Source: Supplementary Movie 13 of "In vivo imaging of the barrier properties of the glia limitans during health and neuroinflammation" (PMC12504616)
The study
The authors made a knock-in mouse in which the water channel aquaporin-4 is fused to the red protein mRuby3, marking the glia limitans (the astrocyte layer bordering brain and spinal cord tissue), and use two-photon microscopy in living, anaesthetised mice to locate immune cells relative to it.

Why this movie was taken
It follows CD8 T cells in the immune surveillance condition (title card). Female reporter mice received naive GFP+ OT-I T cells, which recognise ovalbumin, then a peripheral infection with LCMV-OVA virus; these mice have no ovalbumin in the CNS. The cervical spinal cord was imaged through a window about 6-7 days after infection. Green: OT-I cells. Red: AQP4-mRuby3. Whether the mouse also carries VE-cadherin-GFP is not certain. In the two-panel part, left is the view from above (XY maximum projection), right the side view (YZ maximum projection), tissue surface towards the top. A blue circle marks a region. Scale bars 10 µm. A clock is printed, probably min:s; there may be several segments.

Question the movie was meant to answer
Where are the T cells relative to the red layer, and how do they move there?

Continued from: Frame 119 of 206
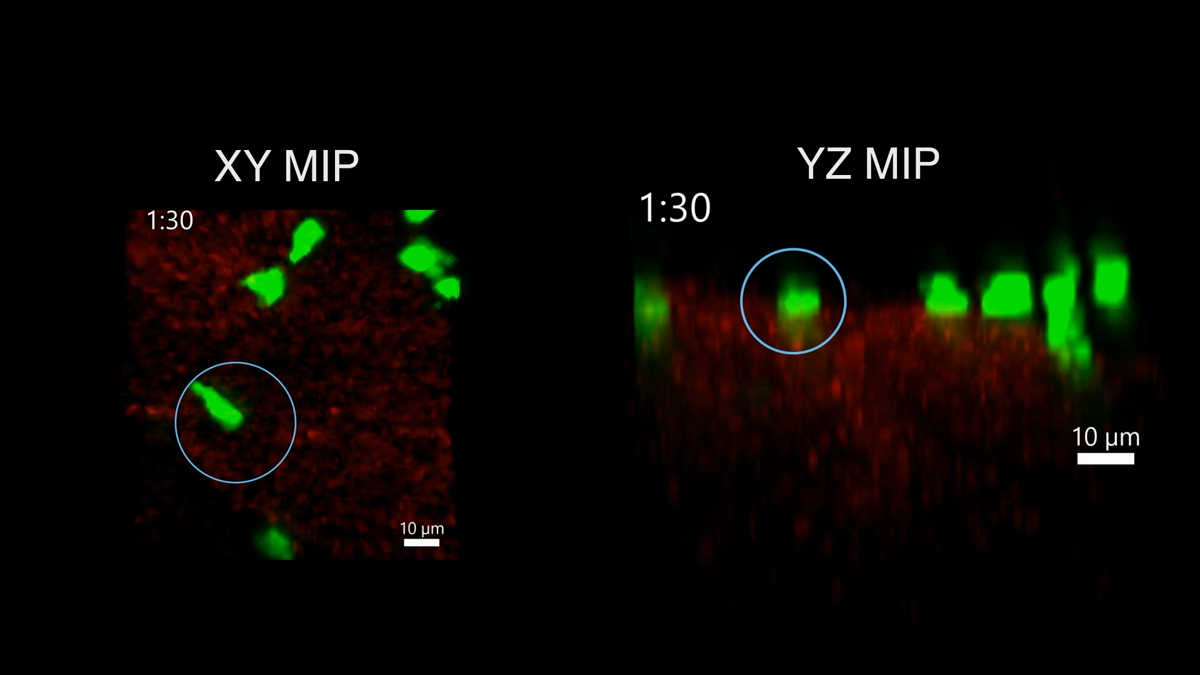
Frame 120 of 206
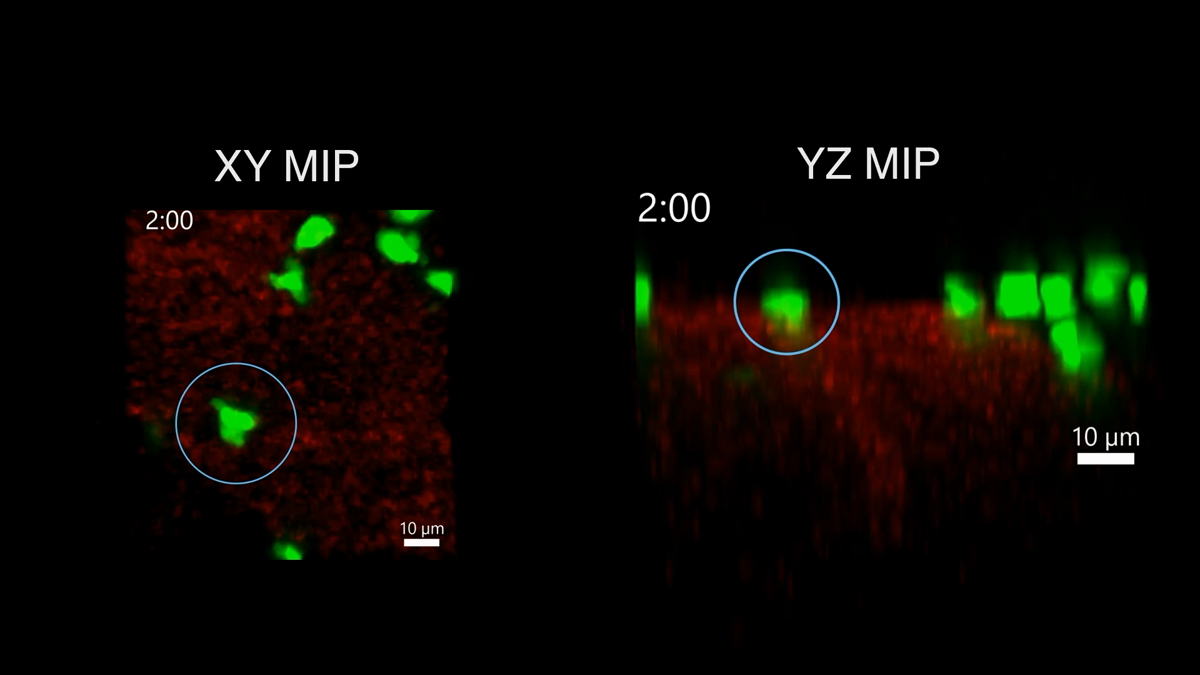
The circled OT-I cell is still crawling, but its single front has divided, as if it were testing two routes. Its body moves on by about 6 µm and the trailing process follows, so the rear keeps retracting. The narrow leading end has become two blunt lobes, one on each side of its earlier heading, probably competing sites of actin protrusion. Such splitting often precedes a turn, but no turn has happened yet. A neighbour also extends several processes, while others keep compact bodies, so the cells are probing without visible synchrony or arrest.

In the side view, the circled cell's bright body stays at the outer AQP4-mRuby3 edge, with only a dim taper below. The deepest signal now separates into a cell near the surface and a bright, distinct body several micrometres lower. This supports overlapping cells over a single stretched one, but the lower cell, where the surface slopes, could be outside the glia limitans or in a perivascular space; crossing remains unproven.

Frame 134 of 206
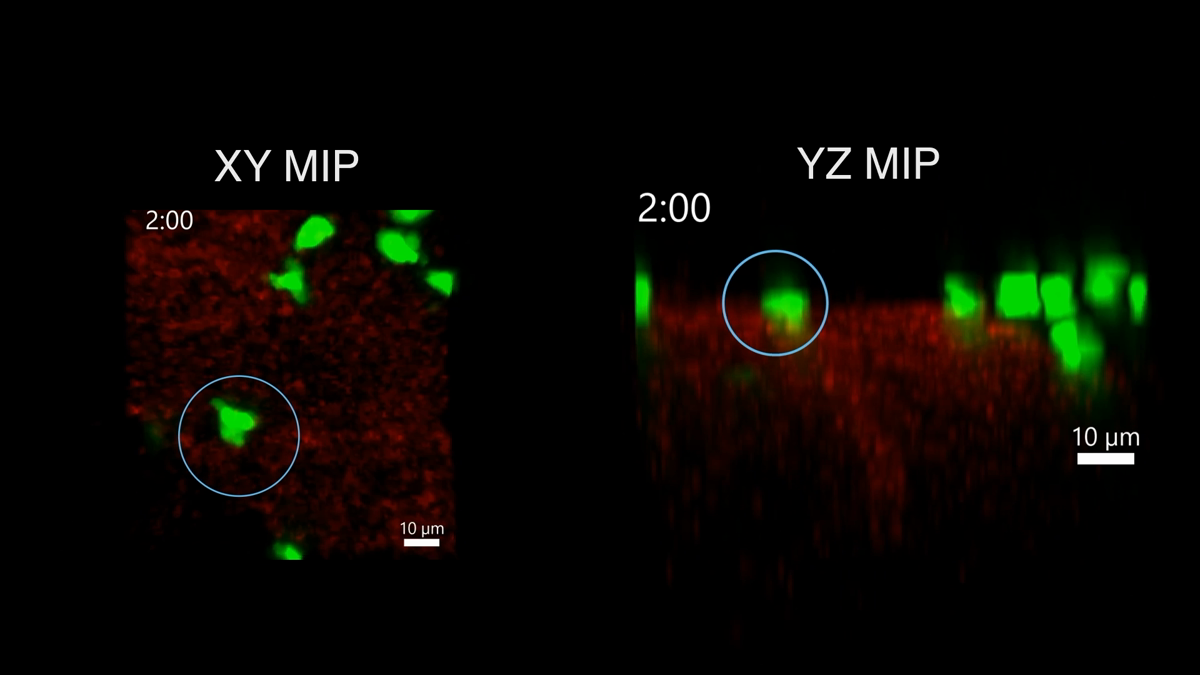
The OT-I cells and the glia limitans are held at 2:00, so this interval cannot show which of the circled cell's two front lobes wins. The marker alone slides toward one of them, which may anticipate a mild turn.

The still view does reveal more of the barrier. Beneath the surface, a faint oblique band of AQP4-mRuby3 runs tens of micrometres into the cord. It is probably endfeet around a penetrating vessel, though without a vessel label this is a guess. Such a sheath could offer T cells a perivascular route inward, yet no bright OT-I cell lies along it here.

One dim GFP patch sits about 12 µm below the astrocyte edge. The side view appears turned roughly 20° from the strict Y axis and drawn in perspective, so cells cannot be paired along a simple shared axis. Allowing for that, the patch matches faint GFP at the margin of the AQP4-poor area, over 20 µm from the circled cell. It could be a cell in the parenchyma or a perivascular space, or one beneath a surface dip or overlying vessel; autofluorescence is also possible. So a few deeper cells cannot be excluded, even though most stay outside.

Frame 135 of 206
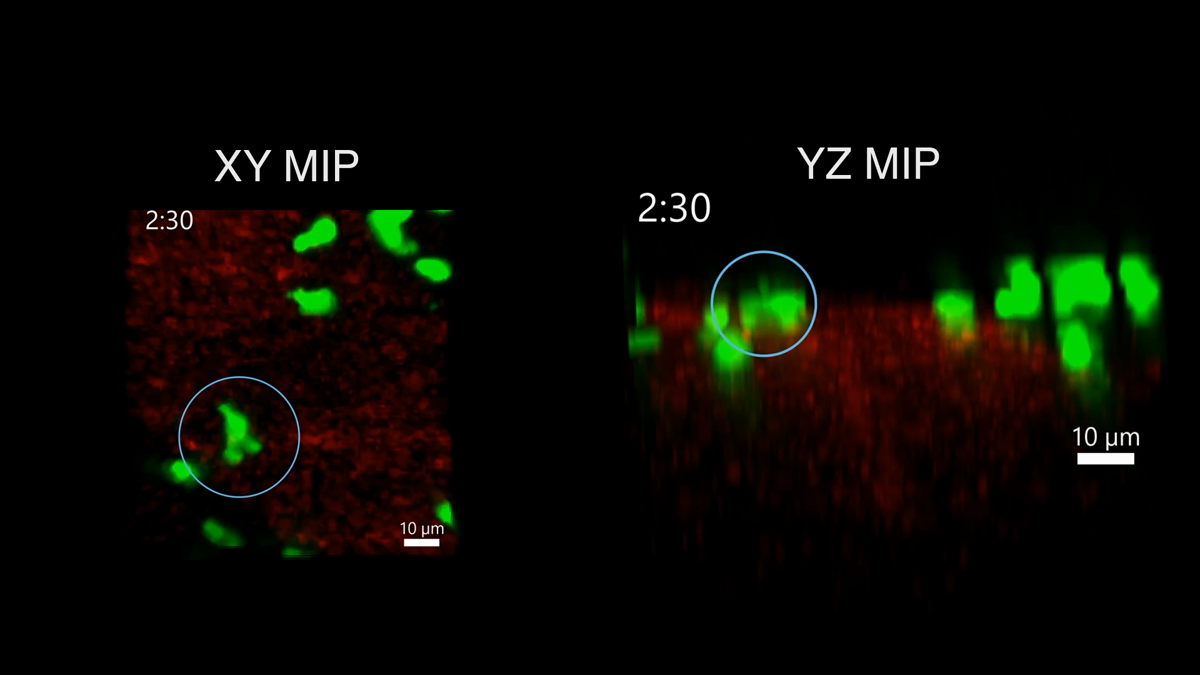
Motile OT-I cells move into view around the patch nearly lacking AQP4-mRuby3, while the circled cell keeps crawling. Its front reaches about 5 µm farther and stays split into two lobes, but its body shifts only about 2-3 µm, so it stretches. The contest between lobes is unresolved, and that alone could slow the cell without antigen arrest. Its bright body remains at the outer astrocyte edge.

Beside it in the side view lie a small body at that edge and a brighter one 5-10 µm lower. Allowing for the oblique view, the small body fits a new cell at the margin of the AQP4-poor patch. The lower one better fits a cell entering at the opposite lateral side of the field, over AQP4-positive tissue, so it is probably not truly next to the circled cell and the edge there is no guide to its depth. The earlier dim patch still glows beside the new cell, so arrival alone does not explain it.

The fast neighbour has now crossed about 40 µm of the field, and its body drops about 2 µm to overlap AQP4-mRuby3. A sloping surface or a real descent could produce this.

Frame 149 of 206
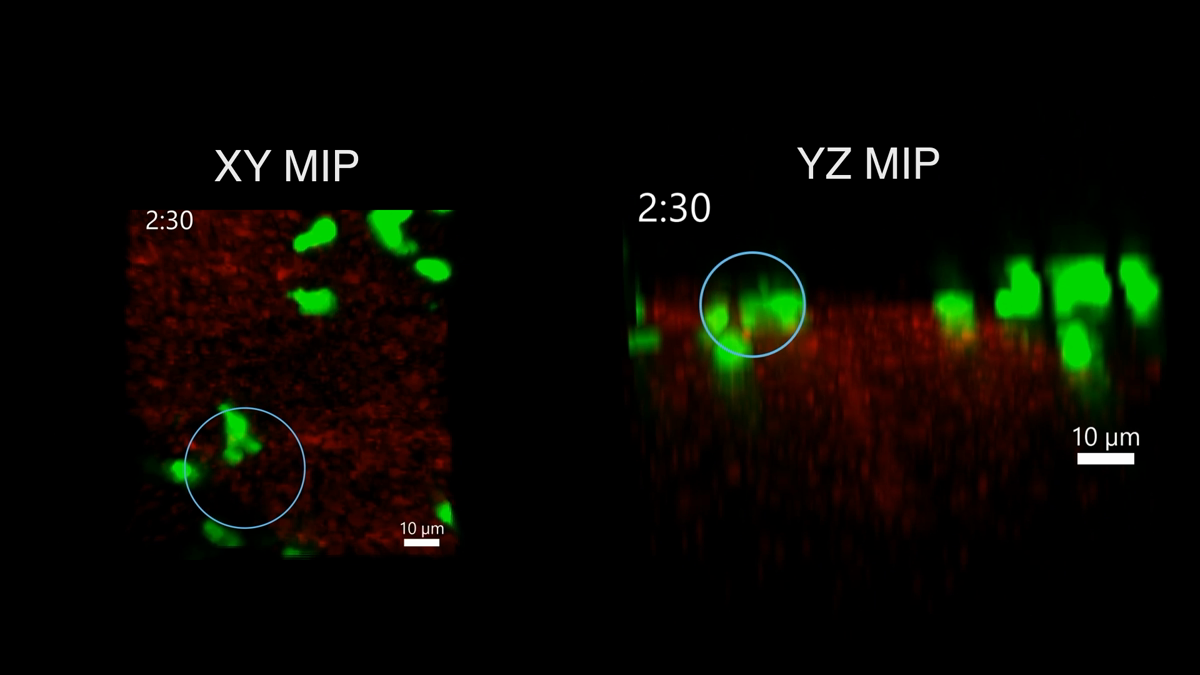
The OT-I cells and the glia limitans are held at 2:30, so no lobe has won and nothing here indicates a pause or antigen arrest. Only the marker slides toward the circled cell's two front lobes, which may anticipate continued travel that way.

The held views make the low body's source clearer. With the side view's turn and perspective taken into account, it fits the OT-I cell at the far lateral edge of the field better than the cell at the patch margin, and far better than a lobe of the circled cell. That makes a dipping lobe unlikely. It also means the low body is seen through a long stretch of overlapping tissue, so the AQP4-mRuby3 edge drawn above it may belong to a different part of the curved surface.

At the opposite end, several OT-I cells rise roughly 10 µm above that edge. They are probably in the leptomeninges or a surface vessel, clear of the astrocyte layer. The space between pia and astrocytes is another possible compartment for cells lying closer to AQP4-mRuby3, and no pial marker separates the two here.

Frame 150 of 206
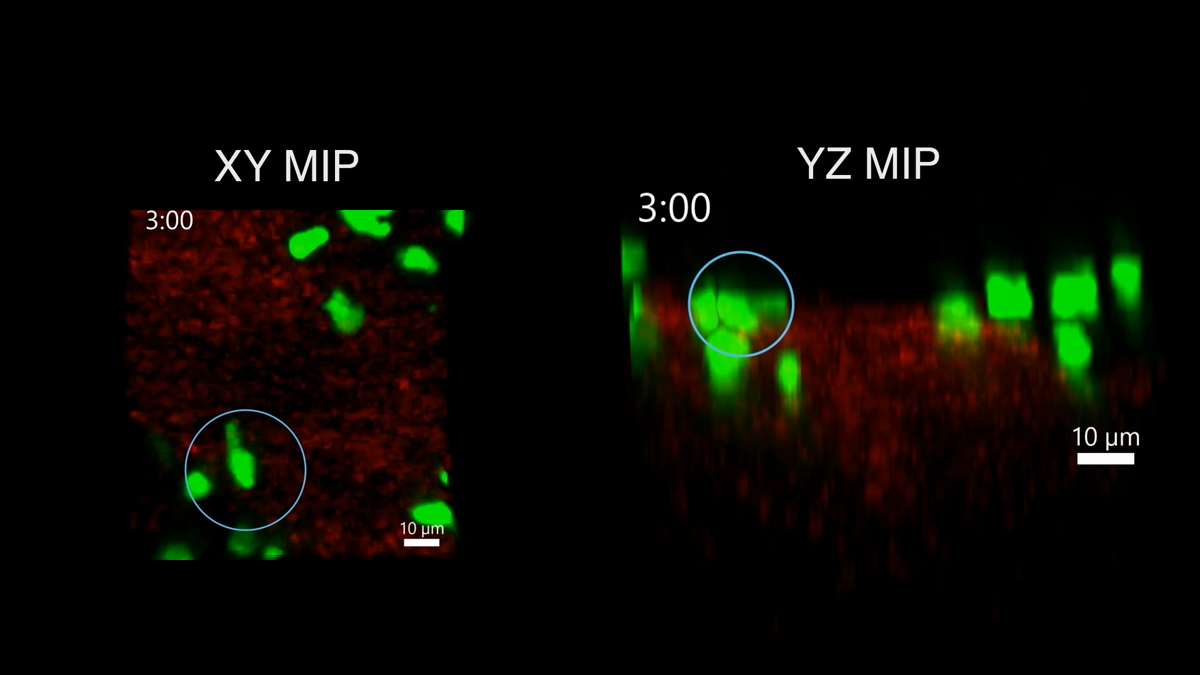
The circled OT-I cell ends its contest of lobes and surges forward along the glia limitans. The two lobes have given way to one blunt front, which advances about 7 µm, while the bulk of the cell moves roughly 10 µm to catch up, leaving a long thin trailing process. This suggests one polarity axis was restored, with myosin contraction probably releasing the earlier stretch. The heading barely changes, so the split front led to no clear turn and the brief slowing was not antigen arrest.

In the side view, two bodies at the AQP4-mRuby3 edge are now distinct from one beneath. They fit the circled cell, the cell at the patch margin and, for the lower one, the cell on the far lateral side, now fully in view from above. A new elongated body about 12 µm below the edge fits a bright sliver just entering on that same side. Both low cells could be in parenchyma, in a perivascular space or on a surface that falls away there.

The fast neighbour sinks further against the astrocyte edge, to about 3-4 µm below its height at 1:30, as it too travels toward that side. This is the nearest thing to a descent so far, but slope remains an alternative.

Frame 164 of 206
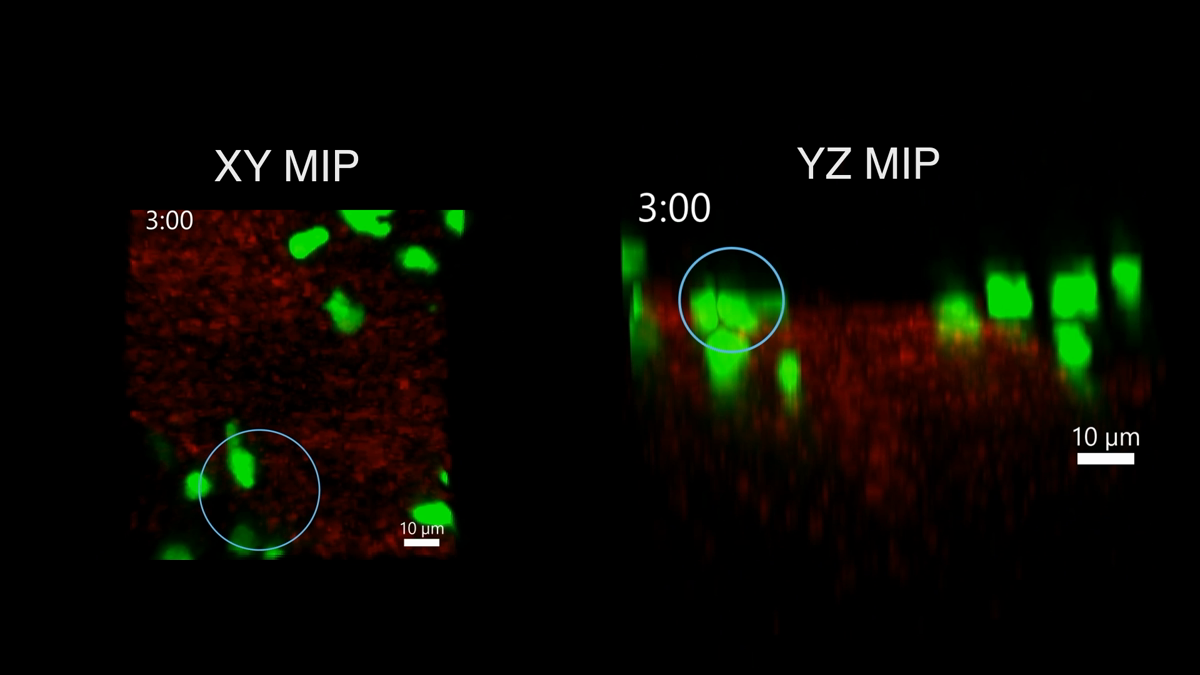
The OT-I cells and the glia limitans are held at 3:00, so the unchanged shapes and depths do not indicate a pause. Only the marker moves, beyond the circled cell's blunt front, which may anticipate more travel that way.

The still view helps place that cell's rear. Allowing for the side view's turn, its thin trailing process probably corresponds to the dimmer GFP extending from its body along the outer AQP4-mRuby3 edge. Front and rear would then lie at similar depth, as expected for crawling along the barrier rather than climbing out of it or pushing through.

The dim GFP patch beside the AQP4-poor area is still present from above, hardly moved since 2:00, and does not line up with the deeper elongated body. Two separate deep-looking signals therefore need explaining: a dim, nearly static one at the patch margin, and a bright one where a cell is entering on the far side. Staying put for a minute suits a stationary cell or autofluorescence better than a passing crawler.

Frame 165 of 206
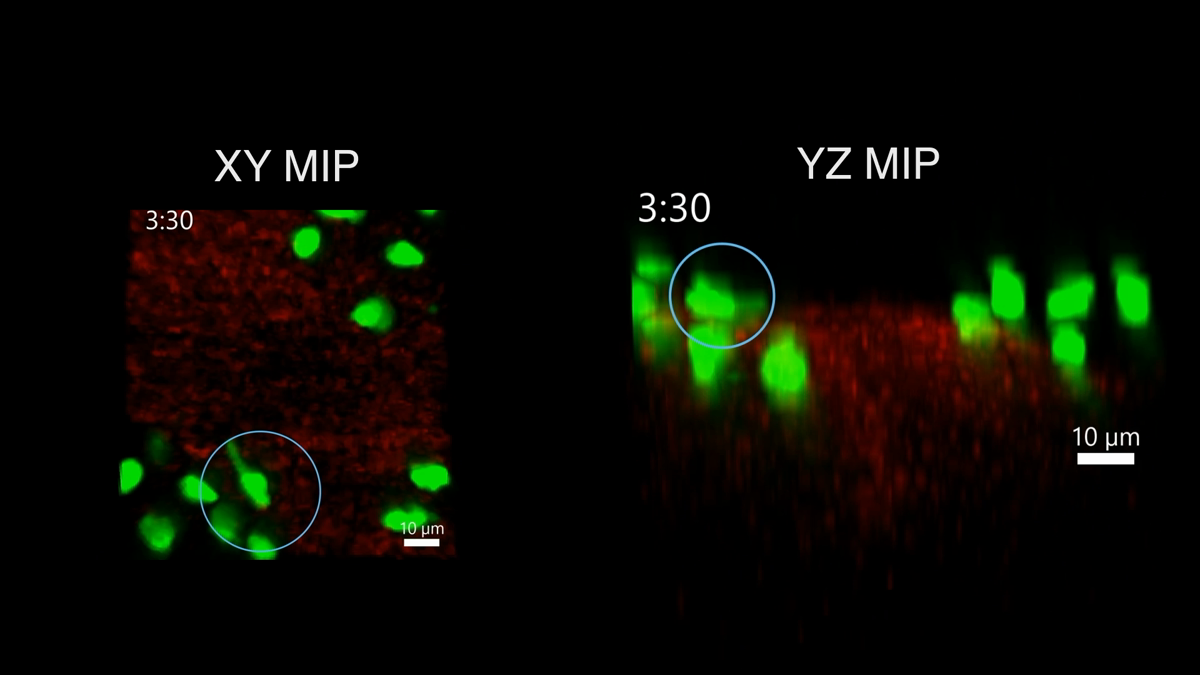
OT-I cells gather abruptly in and around the AQP4-poor patch: the GFP-covered area there roughly doubles in 30 s as about five bright bodies come fully into view. They could be arriving by a vessel-associated route, following a local cue, or entering the imaged depth together; no vessel or chemokine is marked.

The circled cell keeps crawling on the outer face of the glia limitans nearby. Its body moves about 7 µm further on nearly the same heading, and it drags a thin rear process roughly 10 µm long. The front appears to advance faster than rear adhesions release, so this is probably a stretched uropod. From the side, its bright body and dimmer tail run along the AQP4-mRuby3 edge.

The deeper body swells from a sliver to about 8 × 11 µm without sinking further. At the same time, the sliver at the far lateral edge becomes a whole cell from above, and the two match once the view's turn is allowed for. Lateral entry is therefore the better explanation, not inward migration. Whether this cell lies in parenchyma, a perivascular space or on a sloping surface is unresolved.

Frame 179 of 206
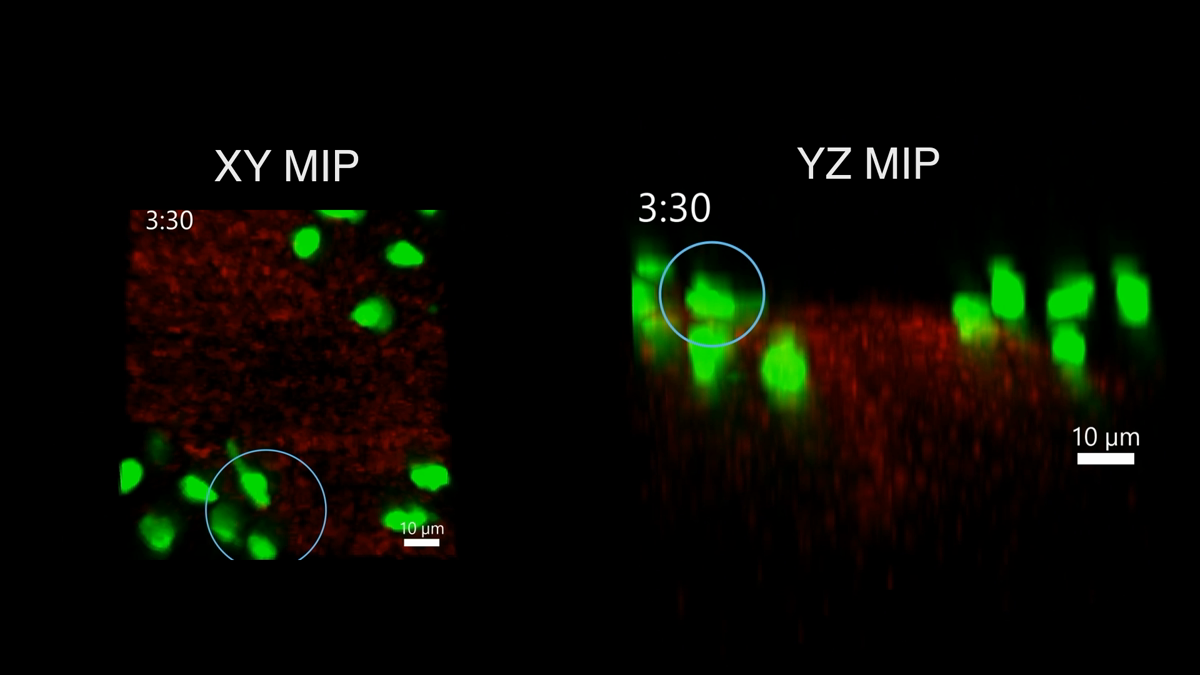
The OT-I cells and the glia limitans are held at 3:30: no cell changes shape or depth, so nothing here indicates arrest. The marker again slides ahead of the circled cell's blunt end, which may anticipate further travel.

The steps already seen add up to roughly 35-40 µm in three minutes, near 12-13 µm/min on an almost straight path. The cell's bright body has stayed at the outer AQP4-mRuby3 edge throughout, as expected for a searching cell that has found no antigen to stop it. The fast neighbour has gone farther, nearly 60 µm across the field since 0:00 at about 16 µm/min, so the circled cell is not the quickest.

The held side view also shows some AQP4-mRuby3 in and beside the narrow gap between the circled cell and the body below it. This should not be read as astrocyte layer lying between them: the lower body best fits a cell more than 40 µm away across the field, brought beneath the circled one by projection. Its relation to its own stretch of barrier would need single optical sections.

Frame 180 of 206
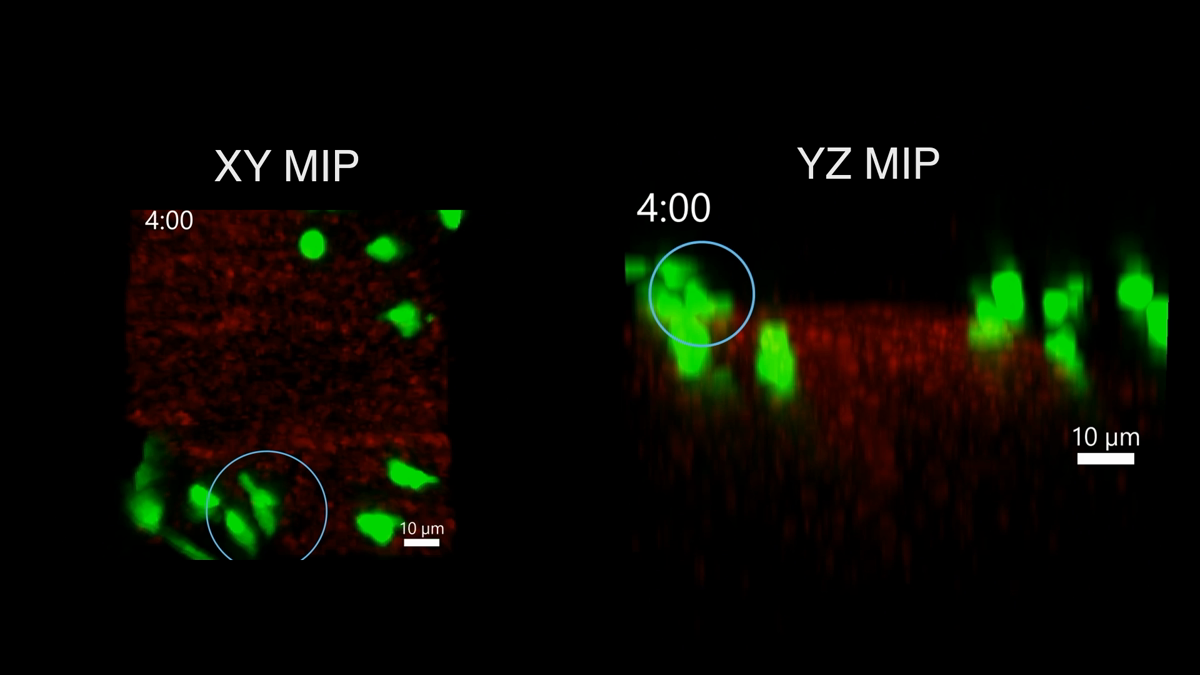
The circled OT-I cell completes another crawling cycle: its front advances about 7 µm, and its thin rear process is pulled in by a similar distance. That fits the stretched uropod proposed earlier, now releasing its adhesions. A blunt lobe also pushes out from its side, probably a new site of actin protrusion, without turning the cell. From the side, its bright body remains at the outer AQP4-mRuby3 edge and the dim tail shortens.

An elongated neighbour now lies almost parallel to it. From above a narrow gap still separates them, so the fused cluster in the side view probably reflects overlap rather than contact or downward crossing.

The deeper cell, over AQP4-positive tissue on the far side, becomes narrower and slightly taller without clearly sinking. Motility is mixed: the fast neighbour travels about 10 µm, while one distant cell, elongated and creeping at 1:00, has become rounded and has shifted only a few micrometres over the last two minutes. Rounding with slowing can mark antigen recognition, but adhesion or confinement could also cause it, and without ovalbumin in this CNS recognition would be unexpected.

